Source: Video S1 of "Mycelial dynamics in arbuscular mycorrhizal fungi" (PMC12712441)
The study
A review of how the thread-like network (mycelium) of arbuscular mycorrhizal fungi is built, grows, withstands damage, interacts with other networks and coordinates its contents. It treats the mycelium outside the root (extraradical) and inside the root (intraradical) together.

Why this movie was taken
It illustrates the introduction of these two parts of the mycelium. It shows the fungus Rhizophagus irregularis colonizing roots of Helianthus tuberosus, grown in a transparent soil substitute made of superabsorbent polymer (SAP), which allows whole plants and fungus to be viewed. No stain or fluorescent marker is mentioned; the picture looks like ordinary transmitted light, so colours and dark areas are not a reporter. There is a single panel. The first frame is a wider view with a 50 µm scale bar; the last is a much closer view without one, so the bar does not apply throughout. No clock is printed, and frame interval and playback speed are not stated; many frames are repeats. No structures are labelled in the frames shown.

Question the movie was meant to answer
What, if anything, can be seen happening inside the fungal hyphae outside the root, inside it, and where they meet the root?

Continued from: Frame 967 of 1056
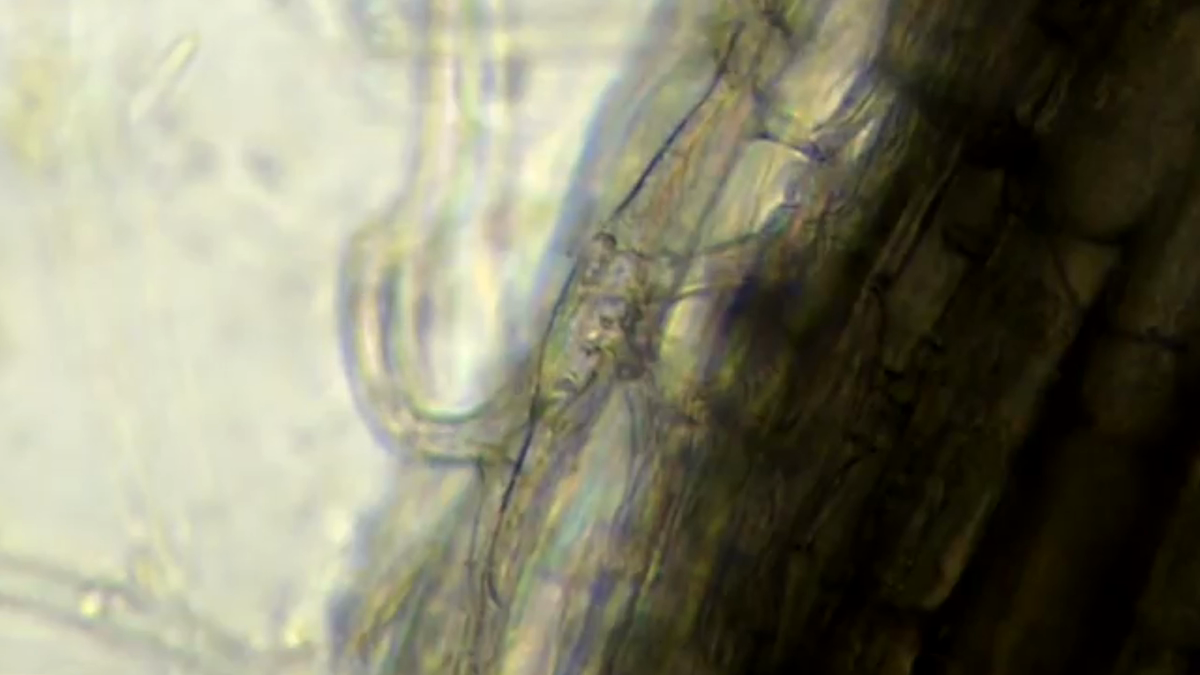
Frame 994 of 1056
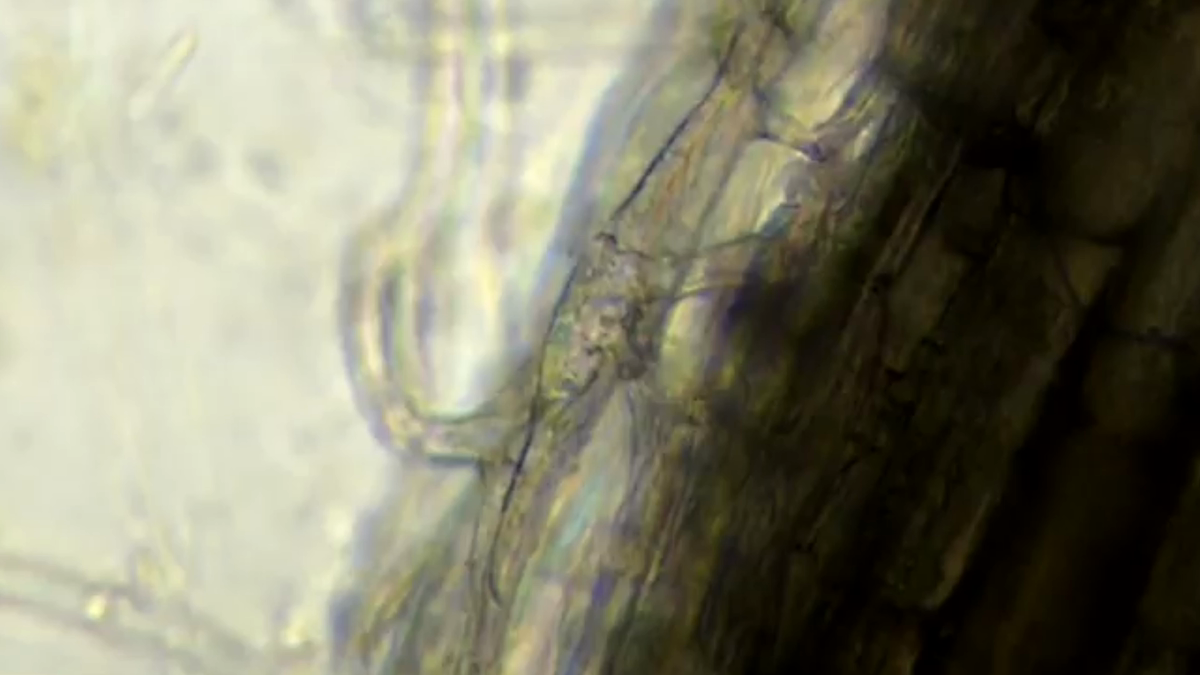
The hypha goes on streaming although its outlines look almost identical throughout. Contents inside the long outer wall, at the crossing and in the cluster lane move outward at about 0.12 to 0.15 µm per frame, and faint movement in the same sense is visible near the dark cortex. Still walls with moving contents are what a mature, non-growing conduit would show.

The curled body and dark knob change slightly together, as does plant tissue further along the root. That shared step is a small focus or compression change and does not affect the slow travel of the patches. Coiled hypha and clumped plant contents both remain possible for the fixed bodies. No return flow toward the root can be picked out here, and no structural opening in the wall is resolved.

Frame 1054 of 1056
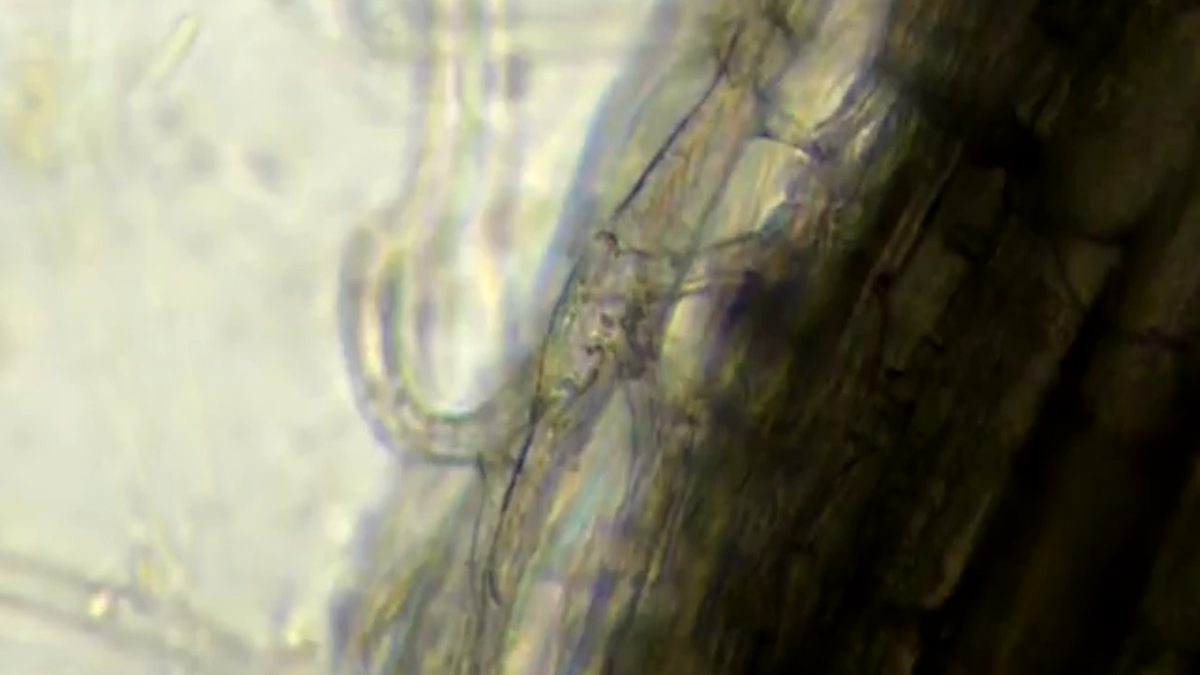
The hypha ends the movie still streaming outward, at about 0.15 µm per frame just inside the root and at the crossing, and slightly slower in the blurred hook. Faint outward movement persists between the paired lines and near the dark cortex. The small knob beside the plant end wall and a dark body in the cluster sharpen in place through a small focus shift; neither the tubes nor the root has grown.

The movie's question therefore gets a positive answer. Outside the root, the hypha carries granules away through the hook and upright tube, with a side stream down a lower arm toward the root. At the junction, the stream crosses the root's outer wall line. Inside, it can be traced along a hypha in the outer tissue, some 80 to 95 µm back toward the cortex, until the dark tissue hides it.

The main stream runs from root to soil. In plate-grown networks most hyphae carry flow both ways at once [PMC11882455]; no return stream stands out in the hook here. The cargo is unidentified, and no arbuscules can be seen.

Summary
In arbuscular mycorrhizas generally, soil hyphae bring phosphate to the root, cross the epidermis and exchange it for plant sugars and lipids in the cortex, and cytoplasm streams through the shared, aseptate network. No clock is shown, so times here are frame numbers and rates are per frame.

Frames 1 to about 151 are a held still, which dissolves by about frame 181 into a live recording of the same root. From then to the end, a hooked hypha about 8 µm wide carries granular contents out of the root at roughly 0.1 to 0.2 µm per frame, or about 4 µm per second if the movie plays in real time at 25 to 30 frames per second. From frame 345 the same recording is enlarged threefold. At frames 487–655 the shoulder is in focus: most of the visible stream continues up the upright tube away from the root, and some turns down a lower arm toward it. At frames 751–1054 the flow is traced back through a column just inside the outer wall and along a band between paired lines toward the cortex. The hyphae and root do not visibly grow.

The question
Yes: streaming is visible in all three places. Outside the root, granules move along the hook and divide at the shoulder (frames 487–655). Where the hypha meets the root, contents cross the outer wall line outward (clearest at frames 775–895), though the opening itself is not resolved. Inside, fainter movement in the same direction follows a hypha about 7 µm wide for some 80 to 95 µm from the wall (clearest at frames 802–847), with short gaps where continuity is inferred. The movement keeps its direction when focus reverses, and neighbouring plant walls stay still. No return stream stands out in the hook, but a slow or low-contrast one could be missed. The dark cortex hides any arbuscules, and the cargo is unlabelled.

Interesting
1. The stream through the hook is mainly outward, although flow both ways within a hypha is common in plate-grown networks [PMC11882455]. It could be a temporary direction, a bulk flow drawn toward growing tips, or one side of a two-way exchange whose return stream is out of focus. Confidence in outward flow is high; in its cause, low. Longer recordings at several depths would show whether it reverses, and a lipid dye would test whether it carries plant-derived fat.

2. At the shoulder, part of the stream turns sharply into a lower arm leading back toward the root (frames 487–655). This could feed a second entry point, or a branch that passes the root. Confidence in the split is high; in where it leads, low. A chitin stain with wheat germ agglutinin and a confocal stack would trace the arm.

3. Curled, dark-edged bodies stay fixed beside the stream just inside the outer wall (frames 751–1054). They could be folds of a hyphal coil or clumped contents of the plant cell. Moving contents in the cluster favour some coiled hypha, with moderate confidence. Combining chitin stain with a plant membrane marker would separate the two and show the wall crossing.

